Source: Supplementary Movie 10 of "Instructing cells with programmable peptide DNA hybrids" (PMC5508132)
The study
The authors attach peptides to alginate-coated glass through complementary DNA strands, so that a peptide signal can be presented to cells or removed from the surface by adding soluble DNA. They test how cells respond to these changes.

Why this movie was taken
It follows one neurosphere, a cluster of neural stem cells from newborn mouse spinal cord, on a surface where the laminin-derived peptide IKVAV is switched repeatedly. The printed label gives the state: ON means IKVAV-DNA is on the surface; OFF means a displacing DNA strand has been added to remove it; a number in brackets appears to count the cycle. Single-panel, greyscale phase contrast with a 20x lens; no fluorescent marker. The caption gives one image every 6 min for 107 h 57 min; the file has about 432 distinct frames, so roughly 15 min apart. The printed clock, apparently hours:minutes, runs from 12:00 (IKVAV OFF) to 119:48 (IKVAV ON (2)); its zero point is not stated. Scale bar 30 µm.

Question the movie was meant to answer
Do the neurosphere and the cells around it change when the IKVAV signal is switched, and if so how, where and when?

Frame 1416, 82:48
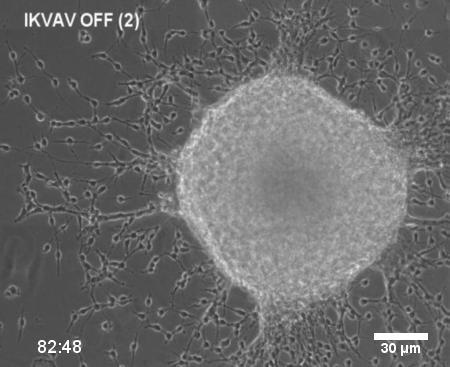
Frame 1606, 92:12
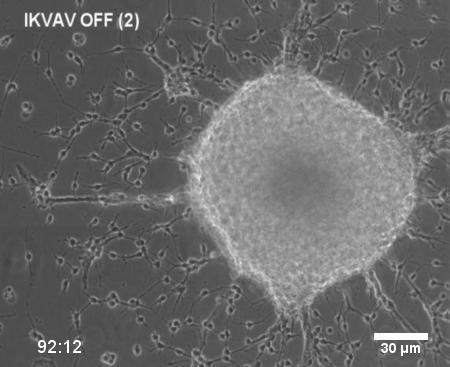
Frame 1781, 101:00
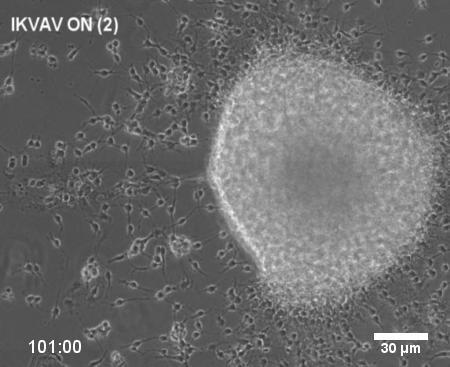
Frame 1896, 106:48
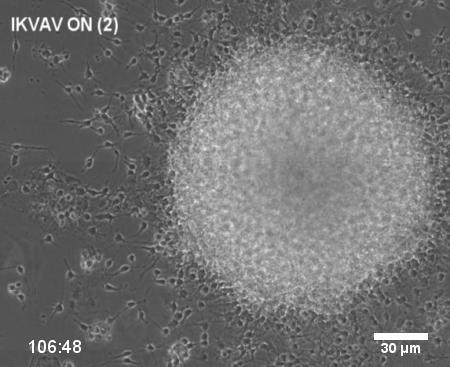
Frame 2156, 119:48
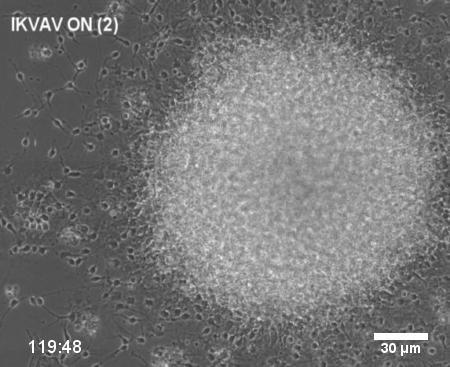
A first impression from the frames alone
The same ON signal gives two modes: cells leave a narrowing core in the first cycle, the whole mass broadens in the second. After the first ON the core keeps its size or narrows while chains and single cells migrate far out. After the second ON the body itself widens with a dense, short fringe, its bright rim is lost and its dark centre fades, and cells near the edge are overtaken. Active wetting of cell aggregates is known elsewhere to depend on the balance of cell-substrate and cell-cell adhesion. A change between escape of single cells and spreading of the whole mass would mean the aggregate's state, not just the ligand, sets the response. Secreted matrix, lower cohesion, differentiation, proliferation or crowding by earlier emigrants could cause it.

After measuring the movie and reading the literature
Same signal: core first shrinks, later flattens
In 3 of 3 movies, a mass of neural stem cells kept shrinking when an adhesive signal was first given back, but spread outwards about four to six hours after the signal was given back a second time; why is untested.

What cannot be tested here comes first. There is no age-matched neurosphere given its first return late, no measurement of surface ligand, and no 3D image. Whether history sets the response is therefore open.

What is seen: in 3 of 3 movies with two labelled returns of IKVAV, the core keeps narrowing through the first and broadens 4-6 h after the second. In the main movie area falls from 51.8k to 43.7k px2, then rises from 40.7k to 65.1k, with loss of the bright rim and dark centre. Counted emigrants rise about tenfold in the first return and do not rise in the second. That count exists for 1 movie only, and the second return starts from an already populated field.

The body itself moves. In the fast phase of the second return, flow is outward at every radius, up to 2.9 px/h at the edge; in the first return it is inward towards the edge and near zero in the middle. Edge flow reverses the same way in Movies 12 and 13. Flattening is the best reading, supported by the fading centre and the low Ki67 fraction in Fig. 4e, but it is inferred. After 108.5 h inner flow is small, so late widening is partly border addition.

Several results narrow the first reader's account. The core also contracts during OFF(2), so the first return failed to reverse a trend more than it caused one. In its first ten hours the area is flat or rising, depending on threshold. Movies 12 and 13 hold fused aggregates, whose rounding may add to narrowing, and lose FGF-2 at the last step; the main movie does not, so FGF-2 removal is not required. On its first, uninterrupted IKVAV, the sphere of Movie 6 spreads as a sheet, and the main sphere was broad and flat at 12 h. The sequence reads as broad, contracting, broad, not as steady accumulation.

The authors report more laminin and less beta1-integrin after IKVAV removal and warn that secreted matrix may alter late cycles. Matrix is a plausible cause; age and unequal delivery remain rivals.

The paper calls all returns migration out, plots one return normalised to the inner sphere (Supp. Fig. 17c), and prints the contracted and broad states of Movie 12 without comment (Supp. Fig. 19d). The nearest opened work, PMC12442610, shows cell loss versus wetting in different tumour spheroids. What is left as new is opposite core responses in the same aggregate.

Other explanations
1. Unequal dose or handling at the last switch, about 30%. For: all 3 movies share the step; switches involve rinsing and fresh DNA; ligand not measured. Against: delayed, sustained response. Not excluded.
2. Age or differentiation alone, about 25%. For: all 3 broaden at about 99-112 h; no age-matched control. Against: sheet spreading under 25 h in Movie 6. Not excluded.
3. FGF-2 removal as common cause, under 5%. For: coincides in 2 of 3. Against: the main movie is IKVAV only.
4. Proliferation as main cause, about 5%. For: none measured. Against: speed, fading centre, low Ki67 in the paper.
5. Focus, threshold or splice artefact, about 2%. For: view shifts at labels. Against: three thresholds agree on the ON(2) rise, which starts hours after the splice; flow control passed; repeats.
6. Recapture or crowding by emigrants, about 10% as main cause, more for the late phase. For: dense fringe, late edge growth exceeding flow. Against: outward flow deep inside at 99.5-108.5 h.
7. Fusion and rounding as the cause of narrowing: possible contributor in Movies 12 and 13. Against: the main movie is a single sphere.
8. Release of tethering chains: right timing by eye, but losing outward pull should round the mass, not widen it.

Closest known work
Nearest opened: PMC12442610 (RAB5A active fluid wetting of breast cancer spheroids; passages read). Same: single cells leaving the core ('solid-to-gas') versus liquid-like spreading, depending on RAB5A and ligand spacing; it also suggests cell-deposited matrix for late spreading. Differs: carcinoma, fixed ligand, genetic change, different spheroids. Left as new: opposite core responses of the same neural aggregate to successive presentations of the same nominal ligand, 3 of 3 movies, cause unknown.
PMC5508132 (source, opened): same movies; reversible migration, no two modes.
PMC11908352 (IRSp53 and active wetting, preprint; not opened, abstract opening): molecular control of wetting in epithelia.
PMC8340405 (neurospheres on surface chemistries; not opened, abstract opening): fixed surfaces, no cycling in the part seen.
Douezan et al. 2011 (reference in PMC12442610; not opened): a lead only.
Searches covered titles and abstracts only.

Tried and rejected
Splice or focus jump as source of the rise: rejected. Fringe counted as core: rejected as sole cause of the fast phase by inner flow, but it contributes after 108.5 h. FGF-2 withdrawal as general cause: rejected by the main movie. First-ON-specific contraction: rejected, because OFF(2) contracts too. Interior relaxing before the edge: main movie only, not claimed. Two modes in all three movies including emigrant counts: withdrawn, emigrants were counted in Movie 10 only. Printed scale gives implausibly small cells, so areas are in pixels. Automatic label detection was unreliable early in Movies 12 and 13; visible labels used. A check returned nothing and was rerun as a check.

